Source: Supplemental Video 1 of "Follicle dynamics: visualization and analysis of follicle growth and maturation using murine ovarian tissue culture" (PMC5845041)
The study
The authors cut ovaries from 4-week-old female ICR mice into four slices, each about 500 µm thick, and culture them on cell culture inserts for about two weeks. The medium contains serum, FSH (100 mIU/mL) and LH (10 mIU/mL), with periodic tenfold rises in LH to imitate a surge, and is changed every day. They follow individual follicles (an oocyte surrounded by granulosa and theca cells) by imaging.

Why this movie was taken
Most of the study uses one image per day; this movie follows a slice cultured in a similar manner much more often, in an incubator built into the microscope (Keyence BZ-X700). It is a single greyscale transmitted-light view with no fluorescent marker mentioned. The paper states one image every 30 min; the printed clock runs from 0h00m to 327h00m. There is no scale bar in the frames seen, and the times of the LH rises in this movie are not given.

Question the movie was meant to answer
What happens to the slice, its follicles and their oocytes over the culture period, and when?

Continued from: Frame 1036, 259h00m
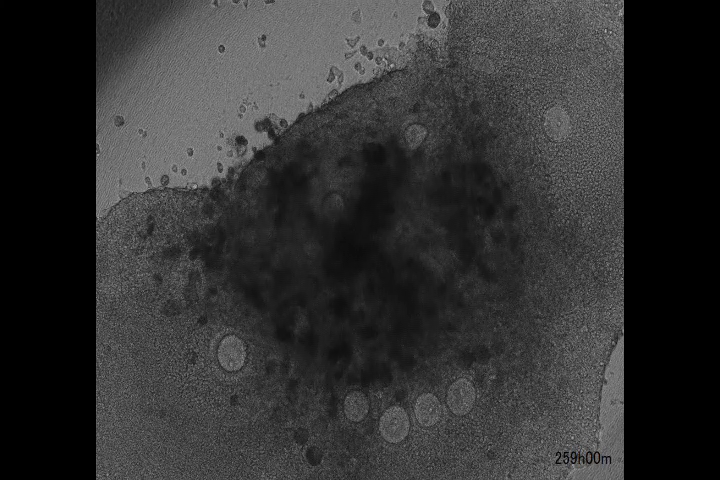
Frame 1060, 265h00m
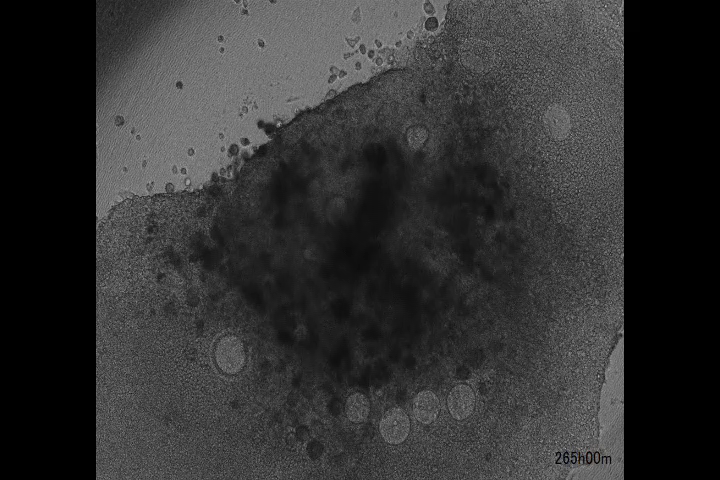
The granulosa sheet's contraction has nearly stalled. The four clustered oocytes keep their arc, and only the outermost one shifts, by less than a quarter of its diameter, while the oocyte on the other flank and the one from the small marginal follicle barely move. The tension that gathered them is probably now balanced by crowding and by attachment to the insert, or the contractile cells are tiring. The free edge beside the notch still recedes slightly, so some retraction persists there.

Shedding is the more active process. A clump of dark spheres on the slice's free edge breaks up by about 261 h, and its members rearrange along the rim, showing how weakly they adhere. More dark spheres also become readable between the slice and the oocyte cluster, which fits continued loss of dying or lipid-laden cells, though focus may reveal some.

The seam-side oocyte shrinks no further and keeps its outline, so degeneration is not clearly advancing. At least one clustered oocyte retains its central dot, a possible germinal vesicle. No new release is visible.

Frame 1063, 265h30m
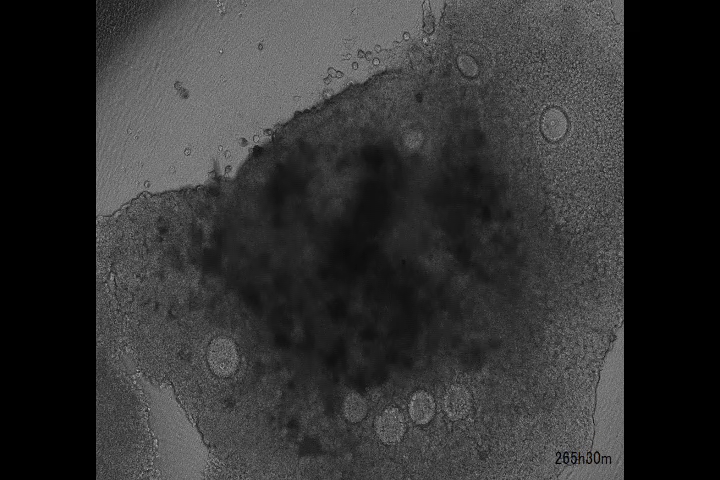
The granulosa sheet has torn, a sudden break quite unlike its slow contraction. A ragged gap now separates its outer part from the cells around the lone oocyte on the slice's flank, narrowing toward a crack-like line farther along. Many loose cells and dark spheres along the slice's free edge also disappear, and the tissue shifts slightly, so fluid movement during a medium change is the likely trigger. Stored contractile tension and weakened adhesion probably let the gap open, supporting my view that the stalled sheet was still under tension.

Recoil seems local: the flank oocyte stays embedded and moves slightly toward the gap, while the four clustered oocytes keep their arc. The outer piece or the torn margins therefore probably gave way.

A sharp oval body lies where the released upper-corner oocyte had been a faint round outline, so it is probably that oocyte. It is clearly narrower than the other oocytes, so it may be tilted, flattened or shrunken as well as better focused. The oocyte from the small marginal follicle shows a clear ring and dot, set off its centre, that could still be a germinal vesicle. No new release is visible.

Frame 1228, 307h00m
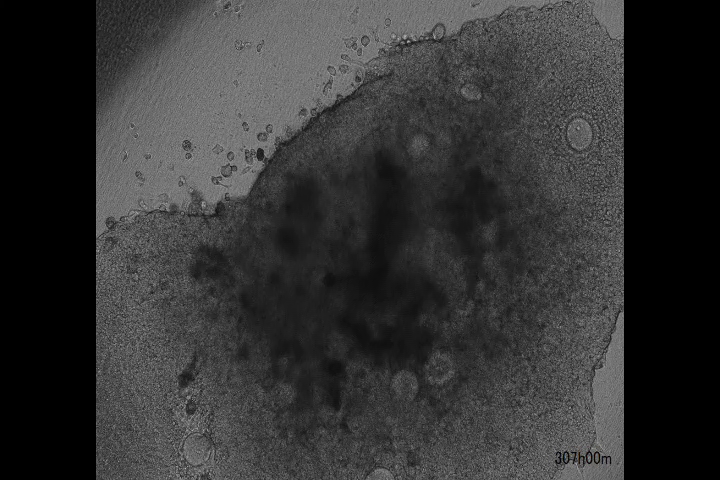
The granulosa sheet is healing its tear. The gap narrows by 272h30m and is nearly shut by 279 h. By 286 h a pale, granular track of loose cells replaces it, so the cells can still spread and rejoin. The flank oocyte travels about two and a half diameters outward along this track, mostly before 293h30m, then stops. Cells converging on the closing gap, or slack left by the tear, probably carry it. Dark spheres collect in the track behind it.

The four-oocyte cluster disperses, so the force balance I inferred was temporary. One oocyte moves outward to the frame edge, two are drawn about a diameter toward the slice, and the seam-side one disappears after 279 h, through burial or degeneration. The upper sheet margin also retracts, and the flattened upper-corner oocyte moves about a diameter toward the slice.

Cells accumulate outside the free edge, mostly rounded and probably shed, but a few are elongated with thin processes, suggesting living migratory cells. The oocyte from the small marginal follicle keeps a dot but no clear surrounding ring, so its nuclear state is uncertain. No new release is visible.

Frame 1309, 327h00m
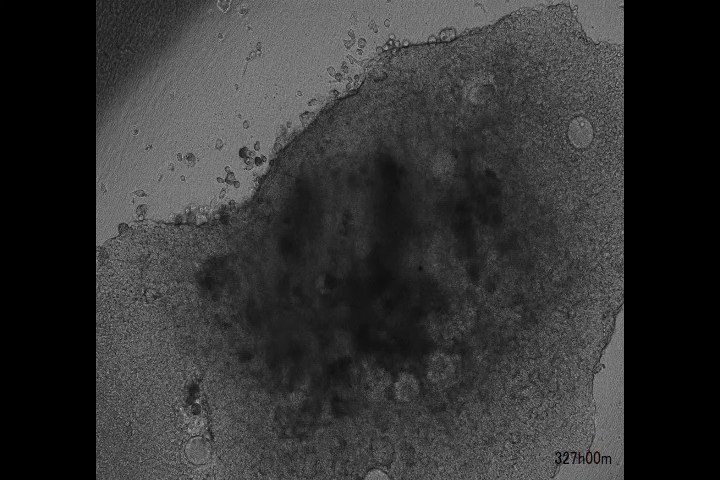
The granulosa sheet has largely settled, while the slice still rearranges inside. The flank oocyte stays put as its track narrows, so the tear's repair is nearly finished, though dark spheres and loose cells remain trapped there. The oocyte from the small marginal follicle hardly moves and keeps its dot.

Tissue within and over the slice is less stable. One enclosed upper oocyte moves about its own diameter inward, mostly after about 320 h, and fades, probably drawn deeper by contracting tissue. The released upper-corner oocyte's crisp oval becomes a blurred crescent in a pale, irregular patch, which could be degeneration or overlying cells. The two oocytes beside the slice look ragged for similar reasons. A pale round body appears beside them from 310 h; it might be the lost seam-side oocyte, but its identity is uncertain.

Spindle-shaped cells in the notch shift and disappear by about 323 h, supporting living, motile cells, whereas rounded shed cells clump. No new release is visible, so outgrowth outlasts ovulation-like activity.

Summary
Gonadotropin-driven granulosa cells nourish each oocyte and enlarge its follicle, and LH can trigger its opening. Here the cut ovary slice first sealed and rounded its margin by 24 h. Its largest marginal follicle then swelled with its oocyte enclosed, fastest after about 45 h, without a definite antrum. A small marginal follicle grew too, and its oocyte probably widened by about a quarter in three to four days. The largest follicle opened from about 78 h, and by 99 h its oocyte lay outside among spilled granulosa. Further oocytes emerged at about 105–108 h, 117–119 h, 126–138 h (a pair, one from the small marginal follicle) and 168–176 h; a deep follicle beside the first release probably opened at 97–105 h. The freed cells spread into a shared sheet, probably by migration and some division. After about 176 h the sheet increasingly contracted, gathering oocytes near an old seam by 259 h. It tore at 265h30m, probably from handling and stored tension, and largely healed by 286 h. Meanwhile dark, probably dying or lipid-laden cells were shed, and several late oocytes became ragged or were lost from view.

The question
The movie answers this partly. It clearly shows closure (0–24 h), follicle growth (24–68 h) and at least six ovulation-like releases (about 90–176 h), with a probable seventh, followed by granulosa outgrowth, contraction and oocyte displacement. The 68h00m frame shows enclosed oocytes; those at 123h00m and 217h30m show oocytes outside their follicles; that at 327h00m shows oocytes still lodged in the sheet, some ragged. It does not show whether LH caused the openings, because LH times are unknown and mechanical rupture remains possible. Nor does it establish meiotic maturation, oocyte viability or the fate of deep follicles, hidden early by thick tissue and later by overlying cells.

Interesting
1. Some released oocytes show a ring and dot, possibly a germinal vesicle with its nucleolus (123h00m; in the second oocyte still at about 192–202 h, more than three days after release). It sits off-centre in some oocytes, which argues against a simple lens effect. Follicle opening may therefore be uncoupled from meiotic resumption. Confidence is low to moderate. Live DNA imaging, lamin staining and checks for polar bodies would test it.

2. Several oocytes creep, then jump outward within hours, one visibly deforming (105h30m, 119 h, 168–176 h). Granulosa or matrix pressure may overcome a local constraint; in isolated mouse follicles, hyaluronan-driven fluid uptake and then wall contraction precede a rapid egg release (PMC11567896). The stepwise motion is well supported, its cause only moderately. Inhibiting hyaluronan synthesis or metalloproteinases, with timed LH or none, could separate matrix expansion, wall proteolysis and LH from simple swelling.

3. The granulosa sheet gathers oocytes, tears and heals while carrying an oocyte along the repair track (217h30m–307h00m). It probably behaves as a tensed tissue, perhaps powered by stromal or theca cells. Confidence is moderate for tension and low for the cell type. Laser cuts, blebbistatin and lineage-labelled cells would test this.

